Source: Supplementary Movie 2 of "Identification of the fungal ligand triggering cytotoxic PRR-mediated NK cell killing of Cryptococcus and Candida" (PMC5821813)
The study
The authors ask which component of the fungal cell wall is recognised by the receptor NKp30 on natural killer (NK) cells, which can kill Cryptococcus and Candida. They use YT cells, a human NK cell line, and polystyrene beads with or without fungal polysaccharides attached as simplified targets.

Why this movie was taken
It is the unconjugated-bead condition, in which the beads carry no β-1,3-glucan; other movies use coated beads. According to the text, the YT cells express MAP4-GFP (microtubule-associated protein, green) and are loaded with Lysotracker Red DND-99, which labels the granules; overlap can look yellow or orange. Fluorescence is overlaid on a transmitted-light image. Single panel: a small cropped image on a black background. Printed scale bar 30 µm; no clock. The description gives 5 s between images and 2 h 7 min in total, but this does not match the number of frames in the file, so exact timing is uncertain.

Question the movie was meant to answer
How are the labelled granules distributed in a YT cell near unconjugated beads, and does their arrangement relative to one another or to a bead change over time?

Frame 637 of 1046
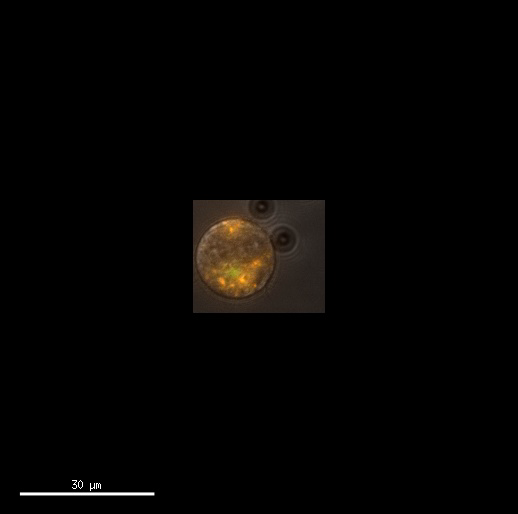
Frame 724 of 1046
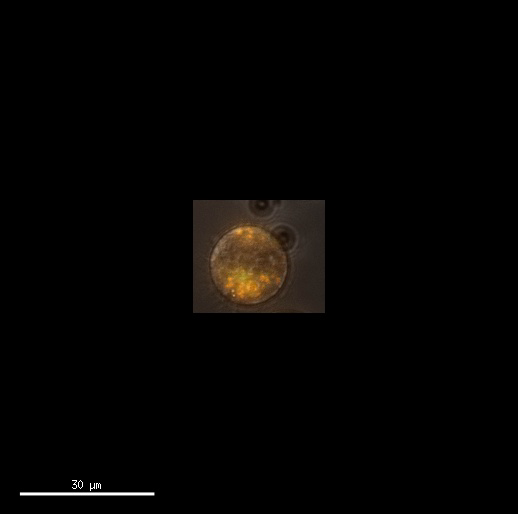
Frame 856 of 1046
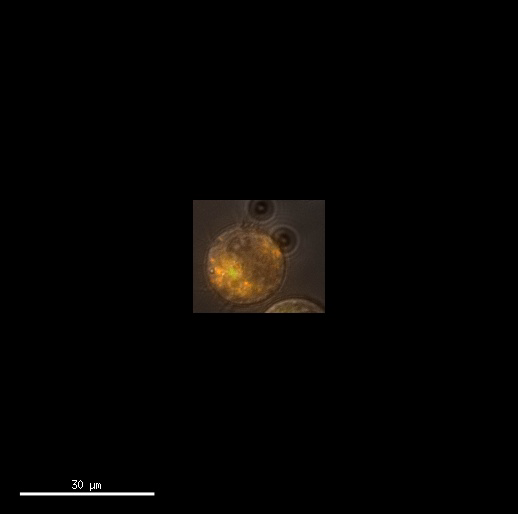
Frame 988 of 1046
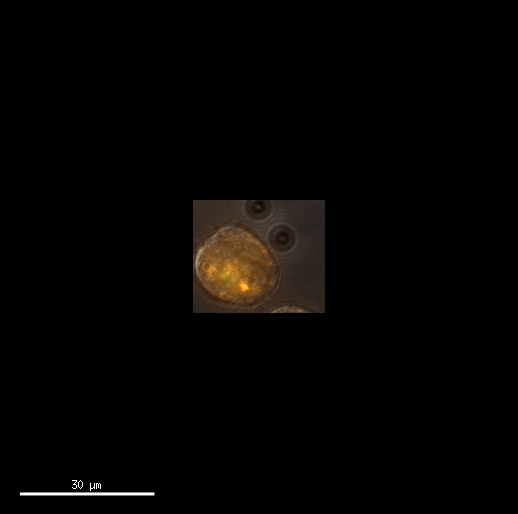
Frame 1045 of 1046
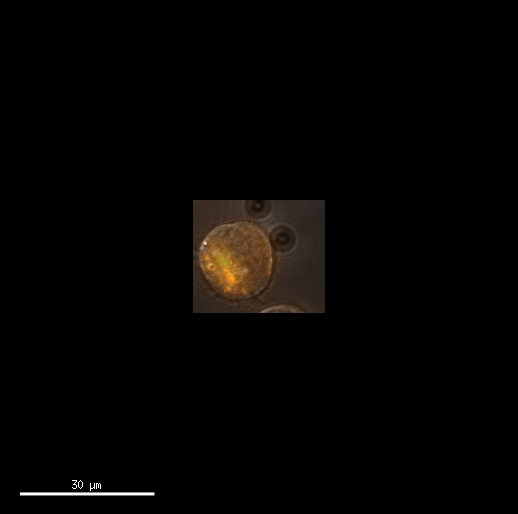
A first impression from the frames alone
Late granule gathering coincides with the cell's widest, apparently most spread state, and loosens as the outline contracts. Seen: the cell is roughly 16-16.5 µm wide early, about 18-18.5 µm at 895-955, and nearer 16.5-17 µm at 1045. The granule patch is closest to the MTOC at about 880-965, then splits into flanking groups and a band (985-1045). Fine projections are present by then. Established: integrin adhesion without a full killing signal can polarise or gather lytic granules in NK cells. Inference: the substrate may be the surface the cell responds to, with MTOC and granules moving along the unseen vertical axis. The unconjugated-bead control would then contain a weak adhesive stimulus that is not the bead. Flattening or blur could give the same in-plane picture.

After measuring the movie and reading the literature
Cell widening, granule gathering and blur coincide
In the one control natural killer cell filmed, granule light gathers most tightly when the cell is widest, but the granules also blur at that moment and the sharp ones do not come closer, so a change in cell height cannot be separated from a real response to the glass.

A resting NK cell keeps its lytic granules scattered; an activated one draws them to the microtubule-organising centre (MTOC). The question is whether a cell beside bare beads gathers granules because it spreads on the chamber floor. The decisive tests, z-stacks and inert or adhesion-blocked glass, cannot be run on this file, and there is one cell with one late episode.

The widening is seen. The cell is 16.2-16.5 µm across early, about 17 µm from frame 450 and 17.3 µm at 866-910, with width near 17.8 µm at 881-955. Projections and a thin skirt appear late, so some spreading is likely. The later contraction is less sure because the tracing misses the skirt and the outline grows again at the end.

The gathering depends on the measure. The brightest light is nearest the MTOC in the window (2.0 µm) and moves out later (2.7-2.95), and the spread of the light narrows and reopens. These support the first reader. Sharp granules disagree: 4.75-5.15 µm in the window and 4.6-4.8 µm after 970. In the same frames granule sharpness falls from 8-9 to 5 and recovers, and the MTOC blurs.

A height change therefore fits best, at about 0.45. Over the movie, area follows rim brightness (r=-0.79), and one excursion at 645-660 shows the reverse coupling. But bead rings stay constant, simulated blur does not reproduce the full gathering or the loosening, the rim does not track area late, and crowding of granules could itself lower sharpness. Real, slow regrouping remains.

The link between area and gathering is significant over the whole movie (-0.52; detrended -0.39) but not in frames 841-1045 (-0.17 to -0.76, p 0.30-0.90), where power is low. It has the claimed sign in 1 of 2 other movies.

The paper prints a wide, projection-bearing cell at 1:47:07 and a nearly flat between-granule distance to 90 min; depending on the frame interval, that plot may stop before this window. It gives no area or MTOC distance. Known work allows granule convergence without polarisation and with LFA-1 input, yet YTS cells on non-activating anti-CD18 glass keep granules scattered, which weakens adhesion alone as the cause.

Verdict: widening seen; gathering and loosening seen in total light but not in sharp granules; a focus or projection effect is the likeliest single account, by inference; a substrate response is untested.

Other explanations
1. Real spreading and real granule regrouping that overlap in time without one causing the other: about 0.25. For: skirt and projections; light gathers beyond what simulated blur gives. Against: sharp granules do not approach.
2. Weak adhesion to the floor flattens the cell and drives gathering (first reader): about 0.15. For: width peak and light gathering overlap, whole-movie correlation -0.52, and LFA-1 takes part in convergence. Against: regrouping starts before the widest state; no significant link in the late window (low power); Movie 3 has the opposite sign; YTS cells on non-activating anti-CD18 glass keep scattered granules. Untested: the live-chamber coating is not stated.
3. Cell or nucleus turning, so MTOC and granules overlap in projection: about 0.10; fits the blur, not separable without z.
4. Light damage or dye exposure causing late swelling: about 0.05; not tested.

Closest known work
Nearest opened: PMC11844255 (passages). YTS cells on non-activating anti-CD18 glass have scattered granules; anti-CD18/anti-CD28 or target cells make them converge on the MTOC; convergence can be uncoupled from polarisation. Same: related cell line and MTOC convergence. Differs: imposed ligands, no outline area, no bare-bead control. Left as new: only the untested idea that the floor acts as a stimulus in this control.
PMC9088006 (review, passages): convergence begins through LFA-1 with other receptors, before commitment to kill; IL-2 can induce it without adhesion.
PMC5826174 (review, passages): LFA-1 stabilises synapses; granule convergence and MTOC docking are separate steps.
PMC9184626 (abstract only): ligand-bound LFA-1 attracts lytic granules within a synapse.
PMC5147001 (tried, not available): not used.

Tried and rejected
Repeated or spliced frames: none. Gross stage defocus: bead profile nearly constant. In-plane blur as the sole cause: rejected. Excluding 1.2 µm round the MTOC against GFP bleed-through: same pattern; frames 1-60 not used as baseline because bleed-through lowers the distance. Lag analysis: broad minima at 0 and at +80 to +120 frames, no clear lead. First crop was wrong, corrected in a check. Masks for Movies 1 and 3 include glow, so their diameters are not comparable with Movie 2.

